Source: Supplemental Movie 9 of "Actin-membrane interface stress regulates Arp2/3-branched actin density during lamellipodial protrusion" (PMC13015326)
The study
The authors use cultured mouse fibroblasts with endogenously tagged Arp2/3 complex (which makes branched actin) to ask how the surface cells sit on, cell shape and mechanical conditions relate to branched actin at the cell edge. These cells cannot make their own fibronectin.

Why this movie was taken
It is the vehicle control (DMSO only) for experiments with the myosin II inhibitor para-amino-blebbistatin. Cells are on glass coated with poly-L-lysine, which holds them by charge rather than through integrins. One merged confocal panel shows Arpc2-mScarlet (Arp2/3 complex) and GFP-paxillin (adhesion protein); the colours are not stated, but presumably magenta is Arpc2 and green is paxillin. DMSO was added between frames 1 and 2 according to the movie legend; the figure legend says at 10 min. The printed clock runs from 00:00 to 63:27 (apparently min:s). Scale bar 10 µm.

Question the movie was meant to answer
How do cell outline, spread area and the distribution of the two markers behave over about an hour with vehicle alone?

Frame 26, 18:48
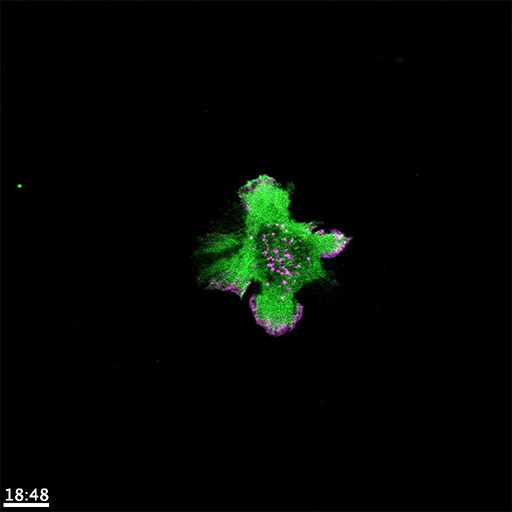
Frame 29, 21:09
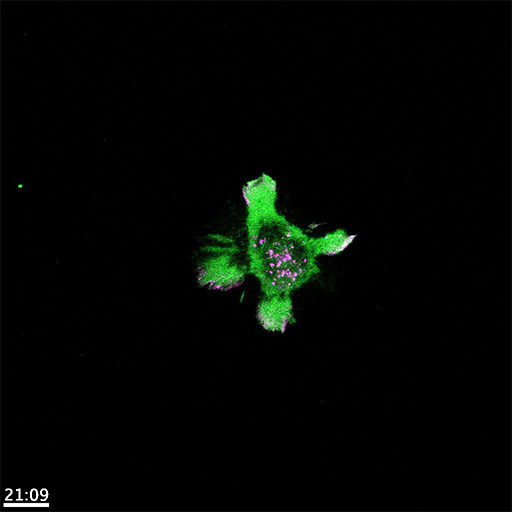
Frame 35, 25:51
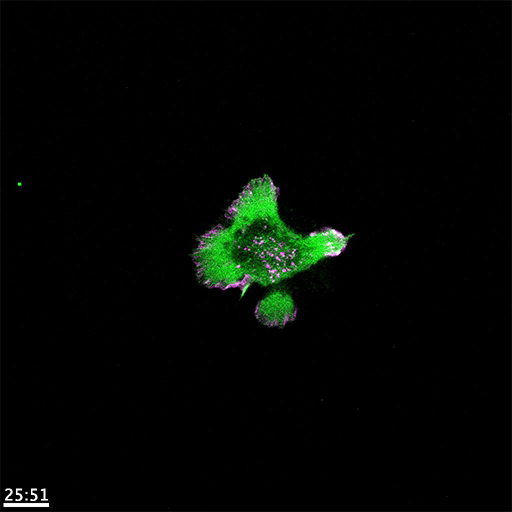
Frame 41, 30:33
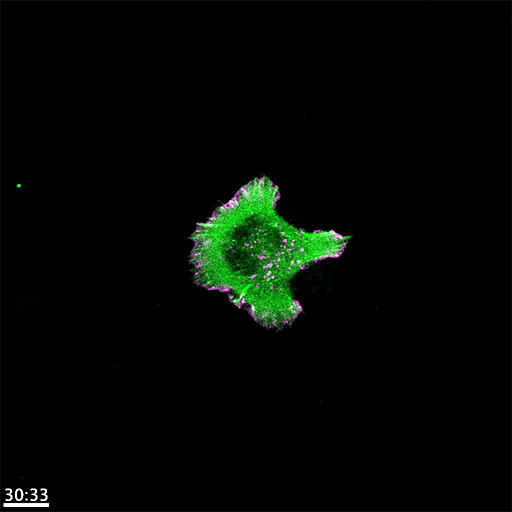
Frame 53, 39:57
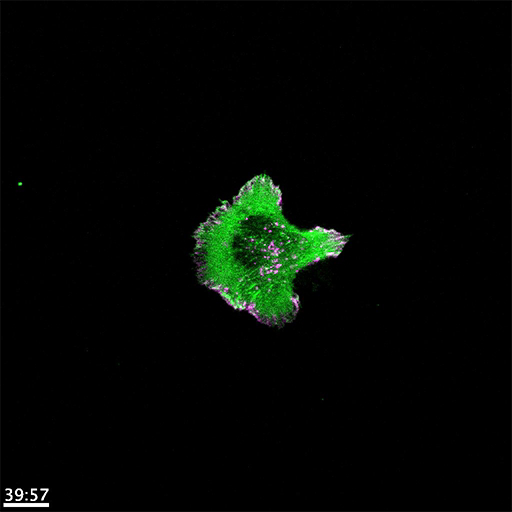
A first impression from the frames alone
A stranded paxillin streak is recaptured and becomes the site of the strongest re-spreading. Seen: at 21:09-23:30 a short paxillin streak sits apart from the in-focus cell. At 25:51 the fan reaches it with an Arpc2-rich finger. At 28:12 the spot carries both Arpc2 and paxillin, and through 30:33-37:36 dense patches of both markers line this margin, with oblique paxillin streaks forming behind it. Inference: a retained contact or retraction fibre may do more than resist retraction. It may locally reactivate Arp2/3 and seed new adhesion, giving the cell a local memory on a surface meant to lack integrin ligand. Retraction fibres guiding re-spreading is known from rounded mitotic cells, but here the cell is probably in interphase on a charge-coated surface. Chance overlap with a margin that was advancing anyway is the main alternative.

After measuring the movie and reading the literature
Cell spreads back over a stranded adhesion streak
One mouse fibroblast on a charge-coated surface shrank, left a short strip of adhesion protein outside its in-focus outline and grew back over it about five minutes later, but it regained more ground elsewhere and most other stranded strips were not quickly recovered, so it is untested whether the strip guided the regrowth.

The decisive tests, cutting the streak or filming many episodes quickly with a membrane marker, cannot be run on this movie. The test that can be run gives no clear excess: counting each distinct streak once, 4 of 11 in this movie were reoccupied within three time points against 3.7 expected at equal distance, and 3 of 6 against 1.5 in the untreated control, Movie 13.

What is seen is one event. The cell loses a third of its in-focus area (742 to 495 um2, 14:06 to 21:09) and regains most of it. The paper's DMSO mean also dips after wash-in, while untreated cells stay flat, so the contraction is probably a handling response (inference). A short paxillin streak is left 2-2.7 um outside the segmented edge at 21:09 and 23:30. An Arpc2-rich finger meets its inner end at 25:51, and both markers reach the site over 28:12-32:54. Yet the contact was young: its site was empty at 14:06 and a spike grew there by 18:48.

It was not the strongest re-spreading by area. The upper-left side gained 76 um2 against 46.5 in the gap, and earlier. Arpc2 at the gap margin ranks first at 25:51 and again only after 37:36. Arpc2 falls overall from cell end to tip along the streak at 25:51, then its peak moves with the edge. That suits a passing lamellipodium.

Evidence against my reading is substantial. Most wholly new ground was in this gap. New area by the streak was brighter in Arpc2 than other new area (78 against 48), though this held for only 3 of 7 reoccupied streaks in two movies. Streak sites stayed occupied longer than matched points (0.46 against 0.18; Movie 13, 0.23 against 0.09), and bright pixels were refilled as often as or more than dark ones. Faint traces in Movie 12 also refilled. Conversely, lower-right streaks here, a long-lived Movie 13 streak and the Movie 7 arm were not refilled. Passive guidance therefore stays open at about 25%; local Arp2/3 activation and memory are untested.

The event is not described in the figures and passages opened. The nearest opened paper reports integrin adhesions overrun and matured by an advancing lamellipodium; respreading along retraction fibres is known after mitosis. What is left as new is the setting, in one cell.

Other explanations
1. Passive guidance by a retraction fibre still joined to the cell: about 25%. For: the evidence listed as against the best explanation. Against: no excess over chance in the main movie by distinct streak (4 of 11, expected 3.7); two lower-right streaks of frames 26 and 29 not reoccupied (lasting 0.0 for both). The upper-right trace with both markers at frame 29 is ambiguous: it fades, the cell gains 9.4 um2 beside it at frame 38 then withdraws, and partly reoccupies that box from about frame 62. Continuity with the cell is untested.
2. Remnant locally activates Arp2/3 and gives lasting memory (first reader's inference): about 5%. For: 78 against 48 at this streak. Against: new area near the streak exceeded other new area in only 1 of 4 reoccupied streaks here (this one) and 2 of 3 in Movie 13, 3 of 7 in all; Arpc2 follows the edge. Sampling of 2:21 cannot establish which came first. Local activation itself is untested.
3. Focus: part of the apparent retraction is the cell lifting out of plane, so stranding and recapture are partly visual. Not exclusive; about 15% as a contributor. For: the lower lobe looks severed at frames 32-35 and rejoins. Against: the fixed dot stays bright, so not stage focus.
4. Noise, drift, splicing: unlikely; object well above background, dot stable, duplicates accounted for.

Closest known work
Nearest: PMC4167701 (opened, passages). Beta3-integrin adhesions on filopodia shafts of fibroblasts on fibronectin are overrun by the advancing lamellipodium, elongate and mature with local protrusion-retraction cycles. Same: an adhesion ahead of the margin is overrun and adhesion grows. Differs: fibronectin, no Arp2/3 label in the passages read, filopodia rather than a stranded corner. Left as new: only the setting (poly-L-lysine, both markers, after stranding), in one event.
PMC7614879 (opened, passages): daughter cells respread along retraction fibres to re-occupy the mother's footprint. Same: retained contacts as shape memory. Differs: mitosis, epithelial cells.
PMC8257581 (opened, passages): long-lived footprints with deposited fibronectin and laminin bias later movement. Differs: MDCK, longer times; the present cells cannot make fibronectin.
PMC10165398 (not opened, abstract): interphase rounding with retraction fibres.

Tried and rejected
1. Sector area and Arpc2 rank: not strongest by area; Arpc2 rank varies until late.
2. Profile along the streak: no Arpc2 peak on it ahead of the edge at 2:21 sampling.
3. Faint pixels (4-15) against dark ones: 0.45 against 0.29 here but 0.19 against 0.30 in Movie 13 at 4-6 px; bright pixels favour reoccupation in both movies or equal. Pixels are not independent.
4. Per-detection matched test: excess in the frame 23-37 window (0.58 against 0.22, n=12), none before (0.44 against 0.54, n=9), Movie 13 0.17 against 0.15 (n=6) and 0.43 against 0.21 (n=7). Detections repeat the same objects, so it was replaced by one count per distinct streak, where the main-movie excess disappears for simple reoccupation but not for lasting occupation. No significance claimed.
5. First dot search in a check used the wrong box; replaced by a check.
6. My first report said 0 of 3 other movies showed lasting re-spreading at a remnant. Withdrawn: Movie 13 has one streak lastingly reoccupied (near-edge, 3.6 px), and faint lateral traces in Movie 12 refill as the cell respreads. Still against a rule: a Movie 13 streak near (172,329) is touched at frame 81 and left (lasting 0.14), one near (157,243) persists over 8 detections without refilling, the Movie 7 right arm remains unfilled to frame 137, and the severed Movie 12 lobe is not reached.

